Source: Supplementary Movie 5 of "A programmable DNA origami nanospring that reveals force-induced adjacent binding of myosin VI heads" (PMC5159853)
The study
The authors build a coil-shaped spring from folded DNA (about 300 nm long at rest) and use it to apply force to single molecules of human myosin VI, a two-headed motor that moves on actin filaments using ATP, while imaging fluorescent tags on the motor.

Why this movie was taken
It images motor and spring together. This is a purified-protein assay on a coated coverslip, with no cells. One end of the spring is held on an actin filament by chemically inactivated myosin II; the other is attached to a DNA-coupled myosin VI dimer. Red is a quantum dot (Q655) labelling myosin VI through a tag on its head; dark yellow is the TAMRA-labelled nanospring. The caption gives no colour for actin. The matching figure used 2 mM ATP plus 100 µM ADP. TIRF microscopy, recorded at 10 Hz, played 5 times faster; a single small merged field, no printed clock or scale bar.

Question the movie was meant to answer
How do the positions of the myosin VI label and the nanospring, and the shape of the spring, change over time when the motor is tethered by the spring?

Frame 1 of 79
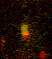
A single myosin VI dimer is tethered here to a spring made of folded DNA, so any step along actin has to be taken against the spring's pull. Myosin VI walks toward the pointed end of actin. In each head, ATP binding releases actin, while phosphate and then ADP release accompany the power stroke and strong binding; the added ADP, if used here as in the matching figure, should prolong attachment. Chemically inactivated myosin II grips the same filament without cycling and anchors the spring's far end. As the motor advances, the coil should lengthen and the load rise, which tests whether the motor keeps stepping, stalls, slips back or lets go.

At the start, the motor sits at one end of its spring: the Q655 signal on its head overlaps the end of an elongated TAMRA signal, whose other end presumably marks the anchor. This fits a spring lying along the unseen filament and perhaps already partly extended, but a resting coil of about 300 nm is close to the optical blur, so one frame cannot show tension or walking direction. A second Q655 dot farther away has no clear spring signal and is probably a motor without a spring, or a stray dot stuck to the glass.

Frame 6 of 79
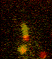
The myosin VI dimer is probably walking away from the anchor and drawing the spring out behind it. Its Q655 label lies farther out, or no farther in, with each frame, for a total of about half its own width in 0.5 s, and most of the gain comes early. The far end of the TAMRA signal stays put and the coil becomes longer and slimmer. The isolated Q655 dot does not move, so stage drift cannot explain this, and its stillness fits a dot stuck to the glass.

If the motor is stepping, each forward step stores energy in the coil and raises the backward load, which could be why the gains shrink. In other work a quantum dot on one myosin VI head jumps forward by about 44 or 76 nm (PMC3601099), so this could be only a few steps; single steps are not resolved. Thermal swinging of a slack coil could contribute, but it should reverse as often as it advances, so the consistent direction favours walking.

Faint TAMRA hazes pass near the motor and beyond the anchor for single frames. A brighter TAMRA object with some Q655-like signal appears only at the end, beyond the motor. It is probably another spring, perhaps carrying a motor, diffusing near the glass.

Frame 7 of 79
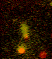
The tethered myosin VI probably held its ground over this single-frame interval, with the spring still drawn out. The TAMRA coil keeps about the same length, and its anchor end stays in place. The Q655 label at its tip dims to a small spot lying slightly nearer the coil. A backward step or recoil could bring it inward, but the spring does not clearly shorten, and quantum dots blink, which makes a faint label's position uncertain. I therefore read the dimming as a change in the dot's emission, not as the motor letting go.

The second spring stays close to where it appeared, and its Q655 signal becomes compact and much brighter over the TAMRA. This supports a spring carrying a motor, now probably held near the glass or on actin rather than diffusing freely. The brightening could reflect the dot leaving a dim state or settling deeper into the evanescent field; it does not by itself show motor activity.

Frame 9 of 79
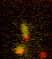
The tethered myosin VI still appears to be holding its spring out, with no convincing new advance or slip. Its Q655 label recovers and again covers the outer end of the TAMRA coil, slightly farther out than when it was dim. This supports blinking or noise as the cause of the earlier inward shift, rather than a backward step. The anchor end stays put. The coil briefly looks rounder, with weak TAMRA signal near the motor, then slim and elongated again, but the motor does not move inward with it. The rounding is therefore more likely thermal motion or fluctuating fluorescence than recoil.

The second motor–spring complex is not rigidly fixed, contrary to one possibility I raised. Its Q655 and TAMRA signals shift sideways together by a fraction of the spot's width, while the isolated dot barely moves. A motor towing its spring, or a loosely held complex fluctuating, could do this; the shift is too brief to distinguish them.

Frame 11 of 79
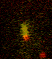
The second motor–spring complex has left the surface, so its hold was only brief. Its Q655 and TAMRA signals are both strong and nearly stationary at first, then disappear together within a single frame, with neither left behind nor reappearing nearby. A blinking quantum dot would have left the TAMRA spring visible, and bleaching would not normally remove both labels at once. The whole complex therefore probably detached and diffused out of the thin layer that TIRF illuminates. This weakens my earlier reading that it might be towing its spring; a short-lived, perhaps nonspecific contact with actin or glass fits better.

The tethered myosin VI stays at the outer end of its drawn-out spring. Its Q655 label only flickers in shape, and the TAMRA coil keeps its length and anchor position. With the neighbour gone and this pair unmoved, the two were probably not mechanically linked. Continued attachment at both ends explains the persistence, but whether the motor is stalled or waiting between steps cannot be told.

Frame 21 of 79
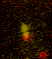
The tethered myosin VI remains attached with its spring drawn out, but makes no net advance. Its Q655 label varies in brightness and outline around one place, and the anchor end of the TAMRA coil also holds its position. The early outward movement has therefore neither continued nor reversed into a lasting recoil, as would be expected if the motor had let go of actin under tension.

The motor is probably held by at least one strongly bound head, balancing whatever pull the spring exerts. In other work, backward load slows myosin VI and can turn it from a walker into an anchor, and ADP favours the bound state. A stall fits, but so do a long pause, small steps forward and back below this resolution, or a motor stuck to the glass.

The coil narrows near the motor, evens out, then narrows again while both ends stay put, so thermal motion or noisy TAMRA signal is likelier than a change in tension.

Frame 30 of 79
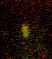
The myosin VI most likely keeps holding the outer end of its spring, even though its label goes dark twice. The Q655 signal fades almost completely, returns at full strength at the same place and stays there, then vanishes again by the current frame. Each time it is dark, the TAMRA coil still reaches roughly to where the motor sat. Had the motor released a stretched spring, its free end should have recoiled toward the anchor within one frame and swung about; return to the same spot also argues against release and rebinding. Quantum dot blinking explains the first gap and probably the second, although loss of the dot cannot yet be excluded there.

While the label is visible, the motor makes no net advance, consistent with a stall or long pause. The coil now looks slightly shorter, mostly at its anchor end, which is within its earlier flicker and not clear evidence of relaxation. The isolated dot also dims without moving, so its change probably reflects emission rather than motor activity.

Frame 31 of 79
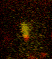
The myosin VI is still at the outer end of its spring, so the second dark interval was also a quantum dot blink rather than loss of the dot or release of the motor. The Q655 signal returns within one frame where the TAMRA coil ends, and that end of the coil has hardly moved. This settles the doubt left at the last frame. A motor that had let go of a stretched spring would have to recoil, extend again and rebind in the same place, which is much less likely.

The coil's anchor end again reaches about as far back as before, so the slight shortening was fluorescence flicker or thermal motion, not relaxation. The Q655 signal extends a little past the coil, but it is dim and uneven, and one such frame cannot show a forward step. A stall or long pause, with at least one head bound, still fits best, though sticking to the glass remains possible.

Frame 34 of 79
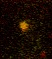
The myosin VI has almost certainly let go of actin, and the stretched spring has snapped it back toward the anchor. Up to the frame just before, the Q655 label stays bright at the outer end of a long TAMRA coil. One frame later, about 0.1 s if no frames were skipped, the coil is a compact, roughly round spot at its anchor end and the label lies over it, slightly toward its old side. The anchor has not moved, so it was the motor end that released, and the motor is still joined to its spring.

This recoil shows that the coil had been held under tension, and that the motor was probably bound to actin through the long pause rather than permanently stuck to the glass. Both heads probably detached while the spring pulled back; a burst of rapid backward steps within one frame cannot be excluded, but is less likely. Whether a head has already rebound near the anchor is not yet visible.

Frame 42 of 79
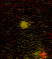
The myosin VI does not fall quiet at once after the recoil. Over two frames its Q655 label moves out again along the line of the earlier run, by nearly a spot width, and the TAMRA coil is drawn slightly with it. In the next frame both drop back, and only then does the coil become a compact round spot. A head may have caught actin briefly and lost it again, a short aborted hold. However, the excursion is several times faster than the motor's first advance, so a free motor swinging on a slack coil explains it as well. The compactness that follows supports release under tension rather than a passing fluctuation.

The Q655 signal then fades until the coil shows only TAMRA. Blinking is likely given its earlier behaviour, but loss of the dot or motor cannot be excluded. Under a second has passed, enough for only a few steps in other assays, and a slack coil would take these up with little visible lengthening.

For one frame a TAMRA streak lies against the side of the tethered coil and the total signal there nearly doubles, so this is probably a loose spring brushing past and not the coil stretching. The isolated dot brightens in place, so its emission probably recovered. Diffuse TAMRA beside it at the end is perhaps another drifting spring.

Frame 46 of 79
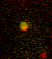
The myosin VI has stayed on its spring and may have rebound actin to begin a new outward run. Its Q655 signal returns over about three frames, first as faint specks in the TAMRA spot, then as a stronger patch along one edge that ends slightly beyond the coil. The earlier fading was therefore a dim or blinking quantum dot, not loss of the dot or motor.

The coil also lengthens slightly on the motor's side while its opposite edge stays nearly in place, as expected if a head has regained actin and the motor is pulling again. A nearly slack spring would offer little resistance to these first steps. However, the displacement is less than a spot's width, and a detached motor swinging on its coil could produce it, so renewed walking needs a sustained advance.

The TAMRA haze beside the isolated dot vanishes within one frame while the dot stays put, which fits an unattached spring passing near the glass.

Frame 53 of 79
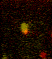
The myosin VI has probably rebound actin and is drawing its spring out again, gaining ground through this interval of about 0.7 s. Its Q655 label flickers, strong in some frames and almost lost in others, but when it can be placed clear of other signals it lies progressively farther out. The motor-side end of the TAMRA coil creeps outward with it, even while the label is dim. By the current frame the label is bright at the coil's outer tip, the coil is clearly longer than it is wide, and the anchor side has moved much less.

That supports the renewed run I suggested last time. The motor keeps to the same side, and its mean pace is close to that of its first advance at the start of the movie, as expected if it is walking again. A detached motor swinging on a slack coil should reverse, so it fits less well, although the dim frames leave gaps. Single steps are not resolved; with a label on one head, forward jumps of about 44 or 76 nm are known from other work (PMC3601099). If a head is bound, the extension should persist. The spring is still much shorter than before the recoil, so the load is probably lower.

In one frame the TAMRA signal widens sideways and nearly doubles, then returns to normal. This fits a loose spring passing over the tethered one rather than a change in its shape.

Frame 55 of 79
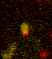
The myosin VI has probably kept its hold on actin and moved a little farther out, so the spring is being drawn out again. The extension persists over two more frames, about 0.2 s, as I said it should if a head is bound. The Q655 label first dims without retreating, then brightens and reaches beyond the TAMRA coil by a further fraction of its width, while the anchor end stays nearly in place. A free motor on a slack coil should swing back and sideways, so that alternative weakens, though two frames cannot exclude it. The gain could be one or a few steps, but they are not resolved, and the brighter label exaggerates its reach.

A separate TAMRA object enters from the edge of the field, looks compact for one frame, then smears toward the tethered pair. This fits an unanchored spring diffusing during the exposure. It does not reach the pair, so it probably does not cause the motor's advance.

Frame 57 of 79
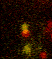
The myosin VI has most likely kept its grip on actin, holding the spring partly drawn out and perhaps gaining slightly more. Over two more frames, about 0.2 s, its Q655 label stays at the outer end of the TAMRA coil, on the same side, while the anchor end barely shifts and the coil looks slimmer. This persistence further weakens the idea of a free motor swinging on a slack spring. The label's outer edge lies slightly farther out, but its signal also broadens, so a new step cannot be claimed; brighter emission or small wobble would look similar.

The unattached spring seems to jump about two spot widths in one frame, to a place beyond the motor, though it could be a different spring arriving. Such a leap, with no clear Q655 on it, fits diffusion rather than walking. A gap still separates it from the tethered pair. At the field's edge, where a small Q655 spot has flickered in one place since early in the movie, a broad Q655 haze without a spring now appears beside that spot. The spot is probably held at the surface; the haze is probably a loose motor or free quantum dot passing by.

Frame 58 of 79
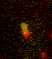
The myosin VI remains bound and has probably drawn its spring out a little further. In one frame, about 0.1 s, the Q655 label moves outward by a small fraction of its width, while the TAMRA coil becomes an evenly filled rod reaching from the anchor to the label. A forward step or two would do this, but the coil's anchor end also tilts slightly outward and sideways, so part of the extra length could be thermal swinging or fluorescence noise. Since the pair has now stayed extended for several frames, a bound head pulling on the coil fits better than a free motor.

The loose spring beyond the motor disappears within the same frame, leaving at most a faint TAMRA patch at the field's edge, and the Q655 haze goes too. Both were therefore probably unattached molecules passing through the evanescent field, whereas the small Q655 spot at the edge stays where it was, as expected of one held at the surface. The tethered motor neither recoils nor follows the departing spring, so the two were probably not linked.

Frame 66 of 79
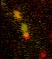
The myosin VI has kept its grip for another 0.8 s or so and has probably gained a little more ground against its spring. The Q655 label first edges out and holds nearly the same place for about half a second, then shifts outward by a fraction of its width late in the interval and mostly keeps that position in the current frame. The anchor end of the TAMRA coil only flickers around its place, and the signal narrows next to the motor. A pause followed by one or a few steps fits this, but a single frame of persistence is short and some inward wobble remains. The lasting extension makes a free motor on a slack coil unlikely.

Beyond the anchor, a second TAMRA object with overlapping Q655 appears within one frame, ragged in outline. It is probably another motor–spring complex arriving from solution, not yet firmly attached.

The Q655 spot at the field's edge stays in place, as before.

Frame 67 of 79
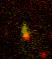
The visiting motor–spring complex has left again, so it had not gained a lasting hold on actin or glass. Its Q655 and TAMRA signals, both present beyond the anchor one frame ago, vanish together within about 0.1 s. Blinking or bleaching would rarely remove both labels at once, so the complex probably diffused out of the evanescent field, as the earlier visitor did.

The tethered myosin VI keeps its grip through this departure, which suggests the two were not mechanically linked. Its Q655 label stays at the outer end of the spring, where the latest small advance left it, and that slightly strengthens the case for a real gain. The TAMRA signal becomes ragged at the anchor end and its bright part sits closer to the motor, but the motor does not move inward. Thermal motion of the coil or fluctuating fluorescence is therefore likelier than recoil, although a loosening anchor would look similar in a single frame.

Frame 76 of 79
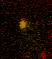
The myosin VI has almost certainly let go of actin a second time, and the spring has pulled it back to the anchor. For about 0.8 s the motor holds the coil extended without net advance, its Q655 label only varying in size and brightness at the outer tip. Within one frame, about 0.1 s, the TAMRA rod then collapses to a compact spot at its anchor end, while the isolated dot stays put. The anchor end had filled in again beforehand, so the raggedness at the last note was flicker rather than a loosening anchor.

This recoil confirms that the renewed extension was held under tension by a bound motor. The Q655 signal now spans the coil and extends slightly past it, on the side opposite the motor's earlier run. The coil also reaches a little farther back. A detached motor swinging freely about the anchor probably explains both; rebinding behind the anchor or a small anchor shift is possible.

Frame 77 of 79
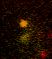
The spring stays relaxed after the second release, and the myosin VI remains attached to it, with no sign of a new outward run. Over this 0.1 s the Q655 label brightens and gathers over the compact TAMRA spot, leaving only a trace of the extension behind the anchor seen one frame ago. That quick return favours a detached motor swinging on a slack coil over rebinding behind the anchor. The brightening probably reflects quantum dot emission, or the motor settling nearer the glass. The whole spot sits slightly farther back, by less than its width, which fits thermal motion, though a small anchor shift remains possible.

A diffuse TAMRA haze without a distinct Q655 spot appears on the side of the motor's earlier run, separated from the pair by a gap. It is probably an unattached spring moving near the glass during the exposure, not the tethered coil stretching, since that coil remains compact with its motor.

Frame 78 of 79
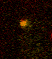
The spring stays relaxed around its anchor, and the myosin VI has not begun another outward run. Over this 0.1 s the Q655 label remains over the compact TAMRA spot, with only a small fringe on the side away from its earlier run, no larger than the usual flicker. The motor is probably still detached and swinging on a slack coil. A rebound head with little load on it would look the same, and one frame is too short to expect visible stretching.

The TAMRA haze beside the pair is gone while the pair stays put, which supports an unattached spring diffusing past rather than part of the tethered coil.

The isolated Q655 dot, in place until now, also goes dark within this frame. Blinking is likely, since it dimmed and recovered in place before, but detachment from the glass cannot be excluded without seeing whether it returns there. The Q655 at the field's edge persists, so the loss is local to that one dot.

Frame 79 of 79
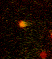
The spring ends the movie relaxed near its anchor, and the myosin VI, still joined to it, has not begun a third outward run. Over this last 0.1 s the TAMRA signal stays compact, while the Q655 label moves to its flank, mainly sideways across the line of the earlier runs, by a fraction of its width. A motor bound to the same straight filament should stay near that line, as this one did while it was pulling. The sideways shift therefore favours a detached motor swinging on a slack coil over a head rebound behind the anchor, although one frame cannot decide and a slightly moved anchor could contribute.

The isolated Q655 dot shines again at its old site, so its dark frame was a blink rather than detachment from the glass.

Taken together, the movie shows a motor that twice held its spring extended and twice recoiled within one frame, with a steady re-extension in between. That fits load building up on bound heads until they release actin, although the force itself was not measured here.

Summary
A myosin VI dimer walks along actin while a DNA nanospring, anchored to the same filament by inactivated myosin II, pulls it back. Each advance lengthens the coil and raises the load. Counting 0.1 s per frame, the motor starts with its spring already drawn out, gains slightly by about 0.5 s, then holds without clear net advance. Its Q655 label blinks off at about 2.2 and 2.9 s but returns at the same place. At about 3.3 s the coil collapses to its anchor within one frame, so the motor almost certainly released actin. The label makes one brief outward excursion, lost by 3.6 s, and then goes dark. From about 4.3 s the motor draws the coil out again, steadily at first and then with a pause near 6 s, and by 6.5 s it nearly regains its earlier position. A second collapse at about 7.5 s leaves the coil relaxed until the end (7.8 s). Load on bound heads probably limits each run. Visiting springs came and went without evident effect on the tethered pair.

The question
The movie answers this partly. When extended, the Q655-labelled motor sits at the outer end of a long TAMRA coil whose other end stays nearly in place (frames 1, 21, 66). When the motor releases, label and coil collapse together at the anchor, and the coil becomes compact (frames 34–42 and 76–79). Between these, the coil lengthens gradually with the label on its outer side and then at its tip (frames 44–66), at first at about the pace of the initial advance. The cycle of slow extension, holding and sudden recoil is clear, and the same paper's spring-only movie repeats it. Individual steps, the coil's turns and small length changes are hidden by optical blur and flicker. Force was not measured, actin is not visible, and rapid backward stepping within one frame cannot be excluded.

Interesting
1. The motor stops at nearly the same distance from its anchor in both runs, within about a tenth. This could be a load-dependent stall, or a favoured actin site or obstacle. I am fairly sure of the similarity, but unsure of its cause. Springs of different stiffness would shift a force-set stopping point, but not an obstacle; calibrated extension would give the load.

2. The motor seems to regain actin about one second after its first release, and perhaps briefly within 0.2 s of it. The spring may act as a leash, keeping detached heads near the filament. The later rebinding is likely, because the advance that follows is sustained; the early one could be a swing. Varying tether length and measuring the delays, with actin labelled, would test this.

3. After the second release, the label first lies on the anchor side opposite the earlier runs, then shifts sideways off their line, moving far more between frames than it did while pulling. This favours free swinging; a head bound behind the anchor or a moved anchor is less likely, and confidence is moderate. In the paper's spring-only movie the anchor-side edge of the coil also sits farther back after each collapse and returns on re-extension, so such a shift need not mean a moved anchor. Faster, longer tracking with a fiducial on the anchor would help.

